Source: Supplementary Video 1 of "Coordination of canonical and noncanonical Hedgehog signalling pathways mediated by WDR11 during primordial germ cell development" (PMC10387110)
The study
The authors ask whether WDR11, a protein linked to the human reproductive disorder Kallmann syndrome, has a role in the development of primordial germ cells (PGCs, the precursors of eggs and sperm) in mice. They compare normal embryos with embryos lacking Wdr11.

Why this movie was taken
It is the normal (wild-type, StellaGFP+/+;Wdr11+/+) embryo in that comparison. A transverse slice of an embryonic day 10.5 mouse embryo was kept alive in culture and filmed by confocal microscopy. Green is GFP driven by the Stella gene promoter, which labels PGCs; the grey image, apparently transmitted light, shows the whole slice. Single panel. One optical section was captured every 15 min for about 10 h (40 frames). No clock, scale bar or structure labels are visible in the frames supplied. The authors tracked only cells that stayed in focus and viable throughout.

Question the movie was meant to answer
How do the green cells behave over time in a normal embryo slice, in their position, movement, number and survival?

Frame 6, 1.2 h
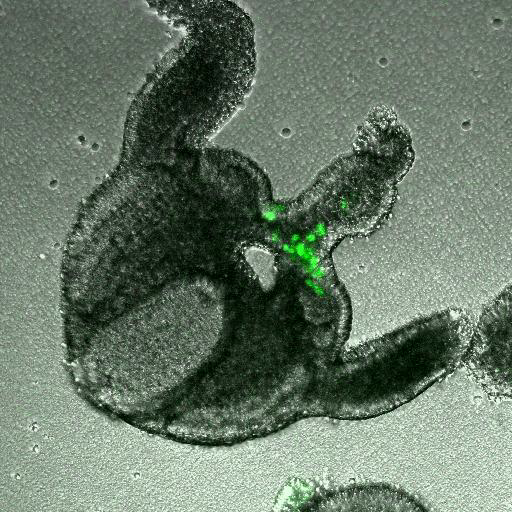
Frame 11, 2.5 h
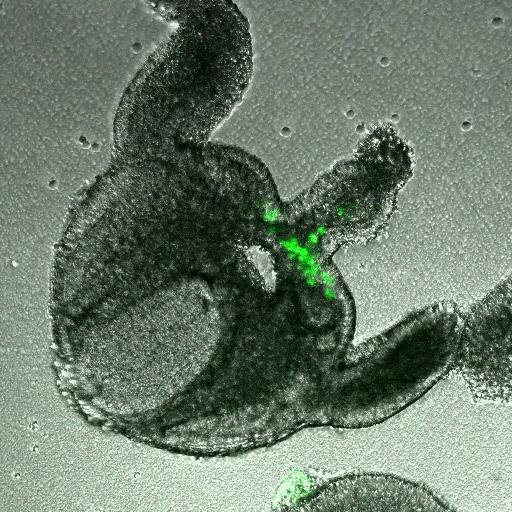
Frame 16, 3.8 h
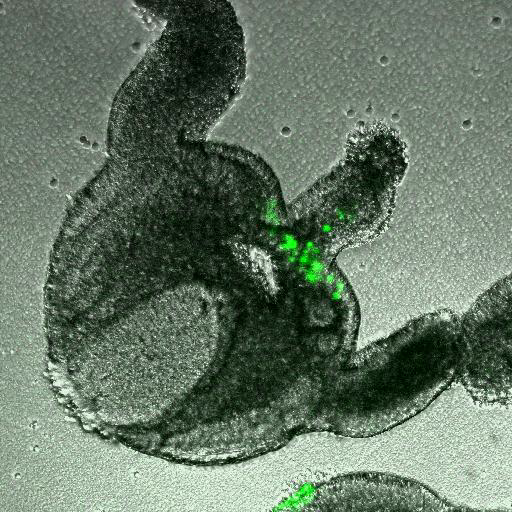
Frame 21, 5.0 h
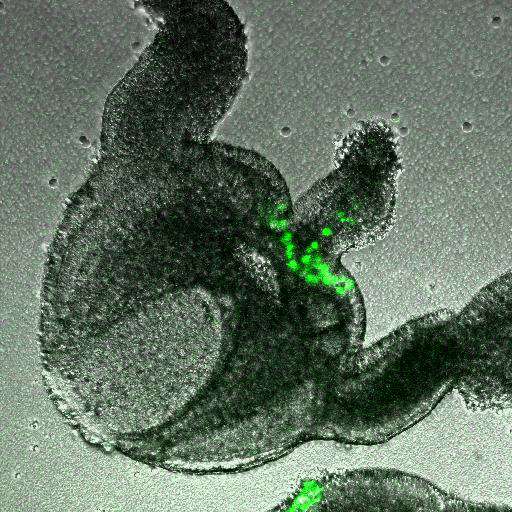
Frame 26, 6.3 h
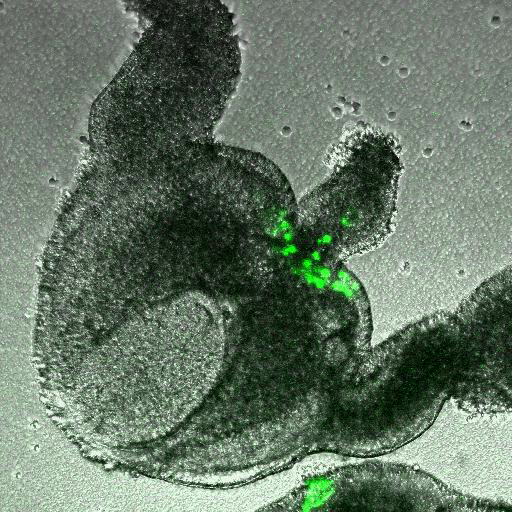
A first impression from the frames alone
A second Stella-GFP mass in the neighbouring slice condenses and goes from a ragged edge to inside the tissue. Seen: from about 0.8 to 3 h the neighbour has a pale, grainy GFP patch on a ragged edge beside its smooth dome. From about 3.5 h the patch is bright and sharply bounded, and by 6.5 to 9.8 h it is a compact wedge with unlabelled tissue on both sides. The notes never followed it. Inference: Stella-GFP cells at a cut edge may be covered by spreading tissue and pack together. It could be an unplanned second record of PGC clumping in culture, without the same midline-to-ridge geometry. Alternatives are the slice sinking into focus, rotating, or autofluorescent debris at the edge.

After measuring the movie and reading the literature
Exposed germ-cell patch ends up inside neighbouring slice
In one cultured mouse embryo slice at the edge of one movie, a ragged outer patch glowing with a germ-cell marker flattens against the slice within 15 to 60 minutes and later appears, in flat view, behind a rim of unlabelled tissue; why it does so is untested, and lasting crowding of the cells is not shown.

What cannot be tested comes first. This is one patch in one slice, filmed in one optical plane with no second fluorescence channel. Depth, germ-cell identity and cell packing stay open.

The lower border of this wild-type movie shows part of a second slice with its own Stella-GFP patch. The first reader was right that the patch changes position. For the first 3 h it is a pale lobe outside the darker edge, with 66-88% of its pixels over clear background. Between frames 14 and 15 it becomes a narrow bright strip against the edge. By frame 25 no pixels remain outside and the median depth is about 14 pixels. The direction holds at all nine threshold pairs and after brightness correction. The speed does not: the main move takes one 15-min interval at the middle threshold and about 1 h at the strictest.

Condensation is only brief. At the step the strip narrows by about a fifth while area times unclipped green stays nearly constant, as flattening of the same material predicts. Width then recovers and green keeps rising, so lasting packing is not shown. Early paleness is partly clipping on a bright background, yet simulated clipping leaves a shortfall, so some brightening is real.

Artefacts are reduced but not eliminated. Frames are not duplicated and the stage does not jump. The patch's frame-to-frame similarity is at its lowest at this interval while the dome and main slice stay ordinary. Against a purely local event, background light falls 7% and main-slice green rises 13%, the fourth largest of 39 steps. A small focus or brightness change therefore coincides with the move.

My preferred reading, at about one in two, is that a thin exposed flap folds or retracts onto a rounding, thickening slice and its cells are carried passively. Dome darkening and rotation of the mass fit. Local sinking or tilting is the main rival. Active covering is less likely but possible. None was tested directly.

In Video 2, one mutant slice, a second patch also loses most of its exposed part, but gradually, noisily and without a step. That is weak support.

The paper does not discuss the patch in the passages read, although Fig. 2A includes it unlabelled. Nearest, PMC3188585 describes slow coalescence in genital ridges, a different site and tempo. What is new is one small edge event. It should not be cited as a second record of germ-cell clumping. A z-stack with a membrane label and a germ-cell stain would decide.

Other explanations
1. Neighbour sinking or tilting through the focal plane (about 0.28, raised after). FOR: gradual green gain, dome sharpness peaking at frame 12, small field-wide change at 14->15. AGAINST: dome and main-slice correlations ordinary there; narrowing with near-constant green.
2. Active covering by spreading tissue plus germ-cell packing, the first reader's idea (about 0.13). FOR: unlabelled rim thickens in frames 18-28; brief compaction. AGAINST: no lasting shrinkage; no advancing sheet or individual cells resolved.
3. Whole-field refocus, stage jump or splice as the full cause (about 0.04). AGAINST: no duplicates, shift about 0.2 px, a check. A small contribution is not excluded.
4. Display clipping alone (about 0.02). AGAINST: clip simulation and the moved transmitted outline.
5. Autofluorescent debris (about 0.03). AGAINST: debris at the main slice's gut tip has E 9-15, background level, against about 110 in the patch. Not formally testable without another channel.

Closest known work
PMC3188585 (opened by keyword passages), nearest: in E11.0 wild-type slices PGCs slowly coalesce into big clusters in the genital ridges within 12 h. Same: compact labelled mass in a cultured mouse slice. Different: ridge site, gradual joining of separate cells, no exposed flap or relocation behind tissue.
PMC7788919 (opened by keyword passages): mixed ES-cell aggregates in which one population comes to envelop another over 24-48 h. Same: labelled cells enclosed by others. Different: aggregates, cell sorting, days not minutes.
PMC10387110 (source, opened by passages): patch visible, not described.
PMC3652777 (opened, only reference-list hits). PMC5537356 not opened (abstract only).
Left as new: one edge patch of Stella-GFP tissue relocated in 15-60 min in a slice. That cut embryonic tissue rounds up and heals is established knowledge; checks found no paper on this preparation.

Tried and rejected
Stage drift, duplicates or splices. Whole-field refocus as full cause, though a small field-wide change remains. Clipping alone. Debris autofluorescence. Lasting condensation. Cell-level packing: texture contrast 0.22-0.26 against 0.32-0.37 in the main slice; cells not resolved. A column-wise tissue-edge profile showed a 15 px upward jump at the dome at frame 15; the overlays show no such edge movement, so I discarded it as threshold crossing inside a darkening dome. My earlier statement that nothing but the patch changes at 14->15 was too strong and is withdrawn. Pixel size not derived.

